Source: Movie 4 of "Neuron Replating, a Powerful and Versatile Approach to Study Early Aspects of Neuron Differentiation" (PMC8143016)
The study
The authors electroporate hippocampal neurons from embryonic day 18.5 mice before first seeding, culture them for 2 days, then detach them with enzyme and rinsing and plate them again. The aim is to return them to an undifferentiated stage so that early differentiation can be studied after gene manipulation. They compare replated with non-replated neurons.

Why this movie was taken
It is part of a live-imaging test of actin in growth cones, the actin-rich tips of neurites. It shows one growth cone of a replated neuron one day after replating, expressing LifeAct-GFP, which labels actin filaments (shown in grey; brighter means more label). Neurons were on poly-lysine-coated glass at 37°C, filmed on a Leica Thunder microscope. Single panel. Images were taken every 5 s for 5 min; the printed clock runs from 0 to 300 s. The file has 57 frames, slightly fewer than that interval predicts. Scale bar 2 µm. A companion movie shows a non-replated neuron.

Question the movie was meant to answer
How do the actin filaments and the outline of this growth cone behave over 5 minutes?

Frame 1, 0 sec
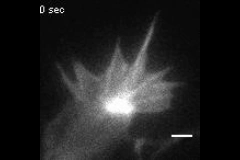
This growth cone is spread and rich in actin filaments, with the form of a tip that is exploring its surroundings one day after the neuron was detached and replated. LifeAct-GFP marks a fan about 12-13 µm across, with straight filopodia joined by fainter veils of lamellipodium. The longest filopodium extends roughly 4 µm beyond the veil, and some bundles can be traced inward as ribs.

In growth cones generally, filopodia contain parallel actin bundles and veils a branched meshwork. Filaments polymerise at the leading edge while myosin II and membrane tension drive them rearward, and disassembly recycles the subunits. The edge advances where assembly outpaces this retrograde flow, often because adhesions grip the substrate, and withdraws where it does not. Microtubules, unlabelled here, enter from the neurite shaft, probably through the dim region behind the fan. At about 6 µm across, that region is wide for a neurite shaft and may include the growth cone's central domain.

At the base of the fan sits a saturated LifeAct patch about 2.5 µm wide. It may be a dense actin accumulation where filaments converge, but a thicker region would also look brighter in this kind of image.

The test is whether replating leaves this machinery working. One frame shows that the architecture has been rebuilt or retained; whether the filaments turn over and the edge moves must come from the next 5 minutes.

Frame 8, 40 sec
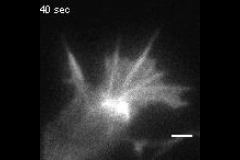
The growth cone's actin is clearly dynamic: over 40 s its edge advances and withdraws in different sectors at once, so control is local. The longest filopodium shortens steadily by about 1.5 µm (roughly 2 µm/min), while the veils beside it advance by up to about 1 µm. Probably tip assembly in that bundle has fallen below retrograde flow, while branched assembly in the veil outpaces it; flow itself is not resolved here.

On the opposite flank, a blunt projection becomes a bright filopodium about 2.5-3 µm longer, mostly within 25 s. Its neighbour swings in and appears to merge with it by 40 s, perhaps by bundle zippering, as the veil between them and the central filopodium withdraws. The far lobe pushes out until about 15 s, then its rear edge hollows inward, as expected from lost adhesion or contraction.

The basal patch changes from a compact oval to a smaller, irregular, two-lobed form. This argues against static thickness alone and favours remodelling actin, possibly a ruffle.

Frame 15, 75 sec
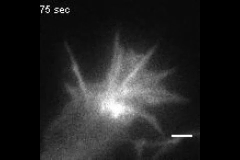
The growth cone redeploys its protrusions within half a minute, adding new filopodia while older ones retract. The longest filopodium loses another 1.4 µm or so at about the earlier rate. Beside the central filopodium, a rib in the veil grows out by about 2.5 µm, mostly within 25 s. It overtakes its slightly shortening neighbour, and the two converge into one wedge by 75 s, again suggesting that bundles zipper together. The bundle on the opposite flank thins and shortens slightly.

The veil also redistributes: it withdraws outside the longest filopodium but refills on the inner side after a brief retreat. The two tips of the far lobe become one point.

A curved process appears from the basal patch between 55 and 65 s and lengthens about 1 µm in the next 10 s. Rapid assembly could produce it, but a raised filopodium swinging down into focus could too. The patch keeps changing shape between frames, supporting actively remodelled actin.

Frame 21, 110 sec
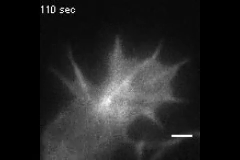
The growth cone reverses its longest filopodium and dismantles most of its basal actin accumulation, so both are transient states. The filopodium loses about 1 µm by 90 s, until its tip is almost flush with the veil, then regrows about 1.5 µm by 110 s at a steeper angle from the same rib. Assembly at its tip probably recovered without building a new bundle.

Meanwhile the neighbouring rib extends about 1.5 µm and the veil fills the notch between them, broadening this side. The far lobe thins to a short spike, while the curved process gains a veil at its base.

On the opposite flank a short projection lengthens about 2 µm within 10 s. That is fast for polymerisation alone, so a filopodium swinging into focus may contribute.

The basal patch disperses mostly by 90 s, leaving a focus in line with the longest filopodium's rib. This fits a collapsing ruffle or disassembling actin, since nearby bundles stay sharp.

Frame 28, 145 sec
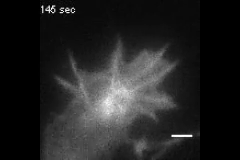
The growth cone refills its leading edge with veil on both sides of the central filopodium while withdrawing its far side, so protrusion shifts between sectors again. On the flank side, the deep notch fills by about 1 µm, nearly all after 130 s. On the other side, a veil lobe pushes out almost to the tip of the longest filopodium. This suggests a burst of branched assembly between existing bundles, although a ruffle settling into focus could exaggerate the speed.

Meanwhile the outer rib loses about 1 µm, the curved process shortens, and a deep cleft separates the rib from the far lobe, probably through lost adhesion or contraction.

The basal accumulation returns to saturation by 120 s, so its earlier dispersal was one phase of a recurring process. A submicron actin focus appears nearby at 130 s, enlarges and shifts about 0.4 µm toward the accumulation by 135 s. By 140 s it gives way to an arc that joins its position to the accumulation. By 145 s the arc is diffuse and the accumulation itself has dimmed below saturation. A dorsal ruffle folding inward could explain this sequence, as could local actin assembly carried inward by flow or contraction.

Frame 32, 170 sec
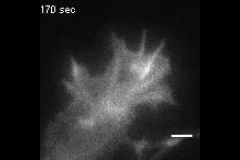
The growth cone finishes dispersing its basal accumulation while assembling a new actin focus in the veil at the longest filopodium. The basal loss is nearly complete by 155 s; the new focus is visible by 150 s, brightens into a streak and shifts about 0.9 µm inward by 170 s (roughly 2.5 µm/min). Retrograde flow of a newly assembled bundle could explain this, although its changing shape could mimic transport. Basal dimming began before the focus appeared, and nothing is seen moving outward between them, so subunits might be recycled but the same filaments probably did not move.

The adjacent veil lobe breaks into small points, one of which becomes a filopodium about 2 µm long, mostly by 160 s, then tilts toward the central filopodium. Converging veil filaments may have seeded it. The central filopodium shortens slightly, then broadens into a two-pointed wedge as veil fills in beside it.

Veil also closes the cleft beside the far lobe between 160 and 170 s, so that withdrawal was reversible. The outer rib blunts, the curved process is lost, and the lower flank filopodium shortens by nearly 1 µm. A faint separate actin focus appears at the base of the flank by 160 s.

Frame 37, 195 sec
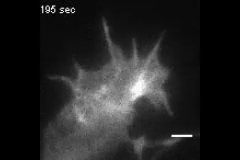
The growth cone carries its new actin focus inward while the same filopodium grows outward. The focus moves about 2 µm toward the base in 25 s (roughly 4.5-5 µm/min), roughly along the longest filopodium's rib, brightening and compacting until it saturates. Its continuous, directed path strengthens the retrograde-flow reading of the previous note, and the rate matches the roughly 5 µm/min measured for lamellipodia in sensory-neuron growth cones (PMC4713067). The brightening suggests that filaments converge, perhaps through myosin II contraction, so peripheral actin could help feed the recurring basal accumulation. Meanwhile the filopodium's tip gains about 0.7 µm, so assembly there probably exceeds any rearward flow of its bundle.

The central filopodium lengthens about 1.5 µm, nearly all by 180 s, then holds its length while the neighbouring filopodium moves closer and rearward. On the opposite flank, a curved process about 2 µm long appears between 180 and 185 s and persists, possibly by swinging into focus rather than polymerising that fast. Small actin foci also come and go in the flank: the one at its base persists, and another appears nearer the front by 185 s. The far lobe's veil withdraws, leaving a backward-pointing spike.

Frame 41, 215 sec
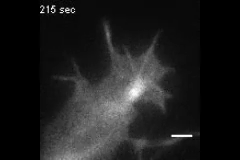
The growth cone begins to contract as the inward movement of its large actin focus stalls. The focus shifts only about 0.4-0.5 µm toward the base in 20 s, mostly by 200 s, then shrinks and dims from 205 s. It probably reaches a zone where flow slows and disassembly exceeds supply. Two smaller foci on the flank side fade by 210 s. LifeAct signal in the fan as a whole falls by about a quarter while the shaft just behind brightens by a similar fraction. Its filopodia stay equally narrow, so a gross loss of focus is unlikely; the contents or thickness of the cone may be shifting rearward, though a small change in focal height could add to this.

The veil between the flank and central filopodia withdraws by about 1.3 µm, mostly after 200 s, undoing its earlier refilling. The curved flank process straightens while its tip holds until 210 s, then recedes slightly. This fits an adherent tip pulled taut by a contracting base, although force is not measured.

The neighbouring filopodium shortens and tilts toward the central one. The far lobe's spike loses nearly 1 µm, but a short new process emerges beside it by 210 s and the outer rib extends slightly, so local protrusion continues during this withdrawal.

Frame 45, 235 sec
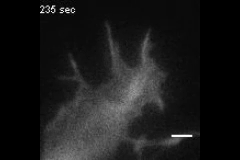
The growth cone loses area and actin label from its whole fan, and its large actin focus disperses in place. From 215 s the focus dims steadily into a diffuse streak along its rib, with no further inward travel, supporting the earlier suggestion that disassembly now exceeds supply. LifeAct in the fan as a whole falls by about a third in these 20 s, with the focus losing far more than its surroundings. Bleaching is an unlikely main cause, because the label stayed nearly level for the first 3 minutes and a neighbouring process does not dim. Net disassembly, thinning or retraction of the fan fits better, with a small focus change still possible.

The small filopodium beside the central one swings onto its base by about 225 s and becomes hard to distinguish from it, consistent with zippering. The longest filopodium swings about 1 µm toward them, mostly by 225 s, while the veil between withdraws by about 1-1.5 µm and the flank-side veil continues to retreat. Contraction or flow of the network holding their bases could explain these changes, though neither is measured.

The outer rib shortens and the far lobe's new process is lost by 230 s. Protrusion persists on the flank: the forward-pointing filopodium lengthens by about 0.7 µm as its lateral neighbour fades and shortens.

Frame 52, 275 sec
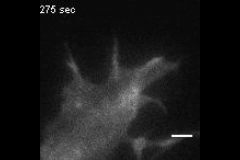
The growth cone stops shrinking, swings its far side outward and regathers actin where its large focus had dispersed. The longest filopodium reverses its earlier swing: its tip moves about 3 µm outward and rearward as its base widens by 250 s, and the bundle brightens from 265 s. The outer rib extends about 1.5 µm, mostly between 260 and 270 s, and veil joins the two into a narrow lobe. Bundle rotation plus assembly could produce this turn.

The far lobe's veil collapses by 260 s, but its tip stays almost fixed, leaving a thin curved process that resembles a retraction fibre and suggests an adherent tip. Beside it, a new accumulation forms by 260 s, within about 0.5 µm of where the large focus stalled, and brightens to 270 s. The repeat at one site suggests a place where filaments tend to converge; contraction may concentrate them there, though local assembly is possible.

On the flank, the lateral process swings forward onto its neighbour, with the web between them filling transiently, again consistent with zippering. The forward filopodium gains about 1 µm and the veil at its base advances similarly, with a small actin focus behind it by 275 s, while the central filopodium shortens by about 1.5 µm.

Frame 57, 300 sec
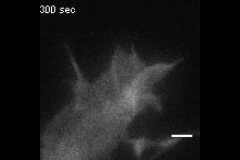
The growth cone rebuilds lamellipodium across the middle of its front by spreading veil between existing bundles. Between the central and longest filopodia the edge advances about 1.5-2 µm, mostly after 285 s, while a new filopodium emerges from it by 290 s and lengthens. Veil also fills in on the central filopodium's flank side, so its bundle becomes an internal rib. Branched assembly probably drives this, with some filaments bundling into the new filopodium.

The longest filopodium swings further outward and joins the outer rib in a single point, consistent with zippering. Veil returns along the thin curved process by 295 s, so its collapse was reversible. The flank's lateral veil withdraws about 1 µm and its small focus fades, while the flank filopodium's tip barely moves. The actin accumulation persists.

Over 5 minutes, this replated growth cone repeatedly built, moved and dismantled actin structures without a sustained overall advance. This last regrowth recovers little of the area lost after about 180 s, so the fan ends roughly a fifth to a quarter smaller than it began. Its motility machinery therefore works one day after replating; whether it matches that of non-replated neurons needs the companion movie and more cells.

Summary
The growth cone explores by assembling actin locally at its edge while moving, bundling and dismantling it further back. Within 40 s, the longest filopodium shortened while neighbouring veils advanced; it continued to about 90 s, then regrew by 110 s. From 110 to 145 s, veil filled the notches beside the central filopodium. The saturated basal accumulation dispersed by 90 s, returned by 120 s and dispersed again by about 155 s.

A new focus appeared in the front veil by 150 s and travelled nearly 3 µm inward by 195 s, as expected from retrograde flow, while its filopodium lengthened. It then stalled and dispersed by 235 s. Between about 180 and 240 s the fan contracted: it lost roughly a quarter of its area and half of its LifeAct signal as veil withdrew and neighbouring filopodia converged. The longest filopodium swung outward by 275 s, and veil rebuilt the middle of the front after 285 s without restoring the lost area. Branched assembly, myosin contraction and changing adhesion probably drive these shifts, but none was measured directly.

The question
The actin is continually reorganised, and the outline is remodelled sector by sector. Filopodia lengthen, shorten, swing and merge over seconds to tens of seconds; veils advance and withdraw by about 1-2 µm, without sustained overall advance and with a net loss of area after 180 s. Frames at 0, 110, 170, 235 and 300 s show the changing outline; 150-235 s shows the focus moving inward and dispersing.

The movie answers the descriptive question clearly for this cone, but only partly for mechanism. LifeAct reports filament density, not individual filaments. The abrupt dimming after 195 s is not simple bleaching, because the label was nearly level before it and a neighbouring process did not dim, but a small focus change cannot be excluded. The companion non-replated cone also extends and collapses veil and filopodia; one cone of each kind cannot show that they behave alike.

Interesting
1. The front focus moved inward (150-200 s) while its filopodium lengthened by about 0.7 µm between 170 and 195 s. Tip assembly may outpace rearward flow. I am fairly sure of the path, less of flow. Single-molecule actin speckles could measure flow, and acute myosin II inhibition could test its contribution.

2. The basal accumulation dispersed, returned and dispersed again within about 155 s, and another formed by 260 s where the travelling focus had dispersed. This could reflect dorsal ruffling or pulsed contraction. Recurrence is clear; periodicity and cause are not. Fast volumetric imaging with a membrane label and a myosin II reporter could separate these explanations.

3. Neighbouring filopodia repeatedly converged, including by 75, 225 and 300 s, suggesting that bundles zipper together, as actin bundles do in fibroblasts (PMC7296148). I am moderately sure of convergence, but overlap could mimic fusion. Super-resolution imaging with labelled fascin could test for shared bundles, and fascin depletion could test its role.

